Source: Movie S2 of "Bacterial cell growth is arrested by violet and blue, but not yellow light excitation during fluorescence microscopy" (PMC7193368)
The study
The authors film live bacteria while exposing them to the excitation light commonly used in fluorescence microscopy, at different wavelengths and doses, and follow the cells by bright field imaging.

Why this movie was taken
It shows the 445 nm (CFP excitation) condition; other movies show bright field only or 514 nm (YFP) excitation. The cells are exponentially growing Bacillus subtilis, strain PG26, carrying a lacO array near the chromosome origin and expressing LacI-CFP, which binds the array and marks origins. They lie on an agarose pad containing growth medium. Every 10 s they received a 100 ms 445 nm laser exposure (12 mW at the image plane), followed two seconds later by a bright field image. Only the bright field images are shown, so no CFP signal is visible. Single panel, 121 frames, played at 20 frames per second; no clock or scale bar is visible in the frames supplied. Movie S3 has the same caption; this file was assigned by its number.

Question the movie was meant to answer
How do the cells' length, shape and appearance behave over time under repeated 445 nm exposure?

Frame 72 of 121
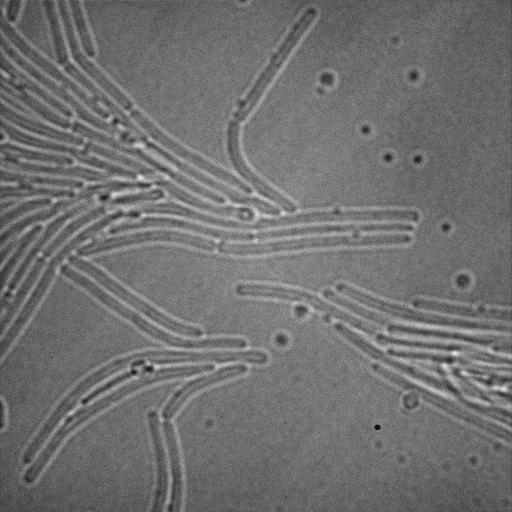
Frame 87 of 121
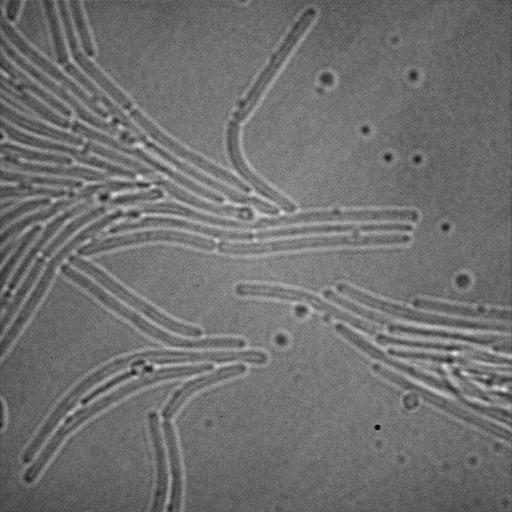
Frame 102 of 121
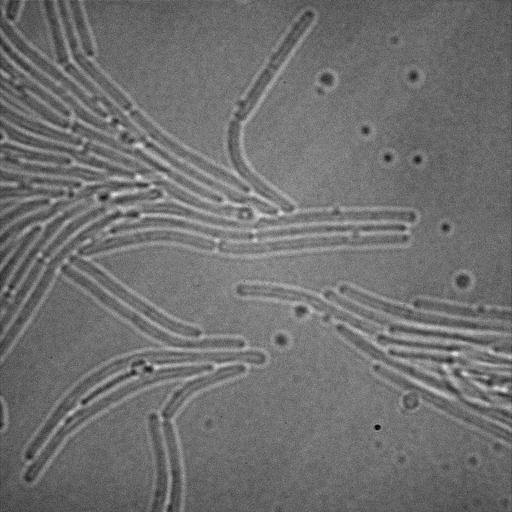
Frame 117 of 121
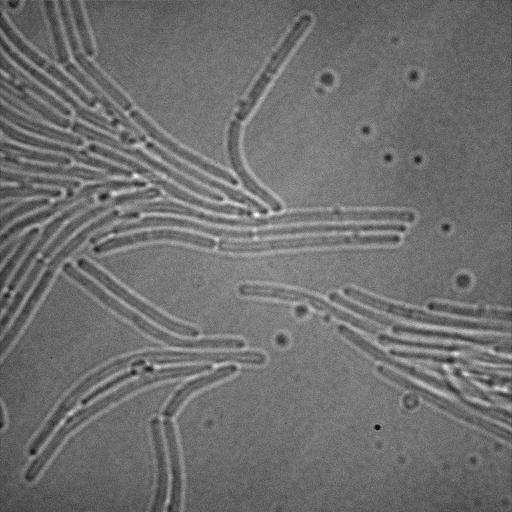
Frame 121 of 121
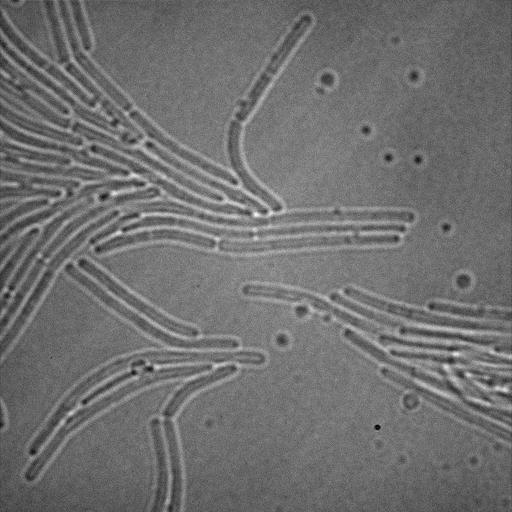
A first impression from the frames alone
Contraction is a one-off, self-limiting event in each cell, at scattered times. Seen: individual poles snap inward and then plateau. The front of the middle strand moves around frames 98-100 and then barely changes to frame 121. The front of the outer strand moves between frames 110 and 114 and then holds. The upper edge cell of the other microcolony moves between about frames 103 and 114 and then holds. Touching neighbours under the same light mostly stay put. Inference: each compartment crosses a threshold, such as membrane permeabilisation or ion-pump failure, and the wall recoils to a relaxed length. Established: the B. subtilis wall is stretched by turgor. A near-binary collapse within a clonal field is more informative than a graded decline.

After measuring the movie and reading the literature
Blue-lit bacteria often end in sudden shortening
Under repeated blue flashes, many Bacillus cells that have stopped growing shorten quickly late in the film, with clear jumps at 9 of 16 tracked cell ends in this movie, but only some then hold still and the cause was not tested.

No dye, membrane-potential or osmotic test exists for these films, so the cause of the contraction is untested. What can be counted is the movement.

In S2, 13 of 16 tracked cell ends show an abrupt late retraction in kymographs at about frames 99-118. Nine exceed the worst jitter of the same tracker on debris; two are within it and two were mistracked. The three cells the reader named move when stated, and drift is too small to explain them.

The retraction appears to belong to single compartments. In the two strands tested, the tip cell shortens while well-matched texture beyond the septum stays within about 1 px, though windows near the septum match poorly and the method gives outliers.

'One-off, self-limiting in each cell' is too broad. Only 3 of the 9 clear S2 steps hold nearly flat for 14 frames or more; four creep on and two are cut off. The edge cell moves in two sub-steps. 'Scattered' is also misleading: detected snaps have an sd of 6.3 frames around frame 107, leaving out cells that never snapped.

Other 445 nm movies agree in part. In S6, a ytvA mutant, 14 of 14 cells shorten by a median of about 15%. Of seven well tracked, six plateau and five do at least half of their shortening in five frames; but A, the fully isolated cell, shortens gradually. In S3 only 4 of 14 poles step clearly. A slow phase precedes the step in 11 of 16 S2 poles but in few S3 poles. S4 and S1, by eye the same fields filmed earlier, show no retraction in 8 kymographs each, though some poles do not extend. Strain labels of S4 and S2 conflict, and S2 cells were probably exposed to 514 nm first.

Turgor loss with elastic recoil of the wall remains the best explanation, at about 60%. Friction that releases gradual shrinkage in jumps is a serious rival at 25%, because most abrupt cells touch others. Darkening, expected of water loss, is inconsistent.

The paper reports arrest and that some cells shrink, but Figs 1-3 contain no B. subtilis length traces. LL-37-treated E. coli halt, shrink and are then permeabilised. Left as new is the speed, compartment restriction and timing of contraction under imaging light, subject to a limited search.

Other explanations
1. Gradual shrinkage released in jumps by friction with pad or neighbours, about 25%. For: sub-steps in crowded cells; the one fully isolated S6 cell, A, shortens gradually (22% in its fastest 5 frames, plateau only 7 frames). Against: B, also standing alone, does 52% in 5 frames and stays flat for 21 (though only 4 px in all); sister compartments barely move in 2 of 2 strands. C, D, Q, R touch or are chained to a neighbour, so their abrupt ends do not exclude friction.
2. Plasmolysis of the protoplast inside an unchanged wall, about 5%: by eye the outer halo retracts too.
3. Pad drying or osmolarity change, about 5%: cell-by-cell timing argues against; no unlit control of equal length and age was examined.
4. Translation, drift or focus, about 5%: debris and septa stay near fixed.
Single-hit random killing as the damage rule (not exclusive with the above): narrow spread among collapsing cells argues against, but censoring of non-responders and possible mistracking leave it open. S2 timing correlates with distance from centre (rho -0.60, p 0.03 uncorrected, 1 of 7 tests); S6 does not (p 0.62).

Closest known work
PMC7193368 (source, opened): reports arrest and shrinkage in these movies; left as new are the single-cell kinetics.
PMC6338858 (opened, passages), nearest outside paper: LL-37 halts E. coli growth, length gradually shrinks, then the membrane is permeabilised (Sytox Orange). Same order of arrest, shrinkage, later discrete event; differs in organism, agent and its wall-stiffening explanation. The passages read do not report an abrupt length drop.
PMC11317493 (abstract only): depolarisation kills dormant B. subtilis through ROS; no contraction mentioned.
PMC8406135 (abstract only): bimodal E. coli response to protonophores.
PMC7718758 (abstract only): cumulative light dose sets yeast growth loss.
A study of LL-37 on single B. subtilis cells is recalled but was not found, so novelty is provisional.

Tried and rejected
Drift, focus and splice: too small. Smooth polynomial decline: rejected for the largest S2 steps, not for pair L or thin. Timing against position and length: one uncorrected S2 trend, none in S6. Slow phase as a general feature: rejected; in S3 only 2 of 14 poles (i, o) had moved inward by 1.5 px by frame 70, and S6 cells had lost only 0.1-1.2 px by about frame 50. Darkening as a snap marker: inconsistent. S4 growth tracking: unusable, NCC down to 0.27, false inward jumps up to 5.5 px; curved R and open-chain bottom did not extend. Debris control: jitter up to 2.9 px per 5 frames, debris4 drifted -3.9 px. Seven S6 cells with an end below NCC 0.95 (F, I, J, K, M, N, P) are excluded from plateau and speed, but F, I, J, M, N remain in the timing figure.
Earlier wording corrected: S6 C, Q and R are not isolated.

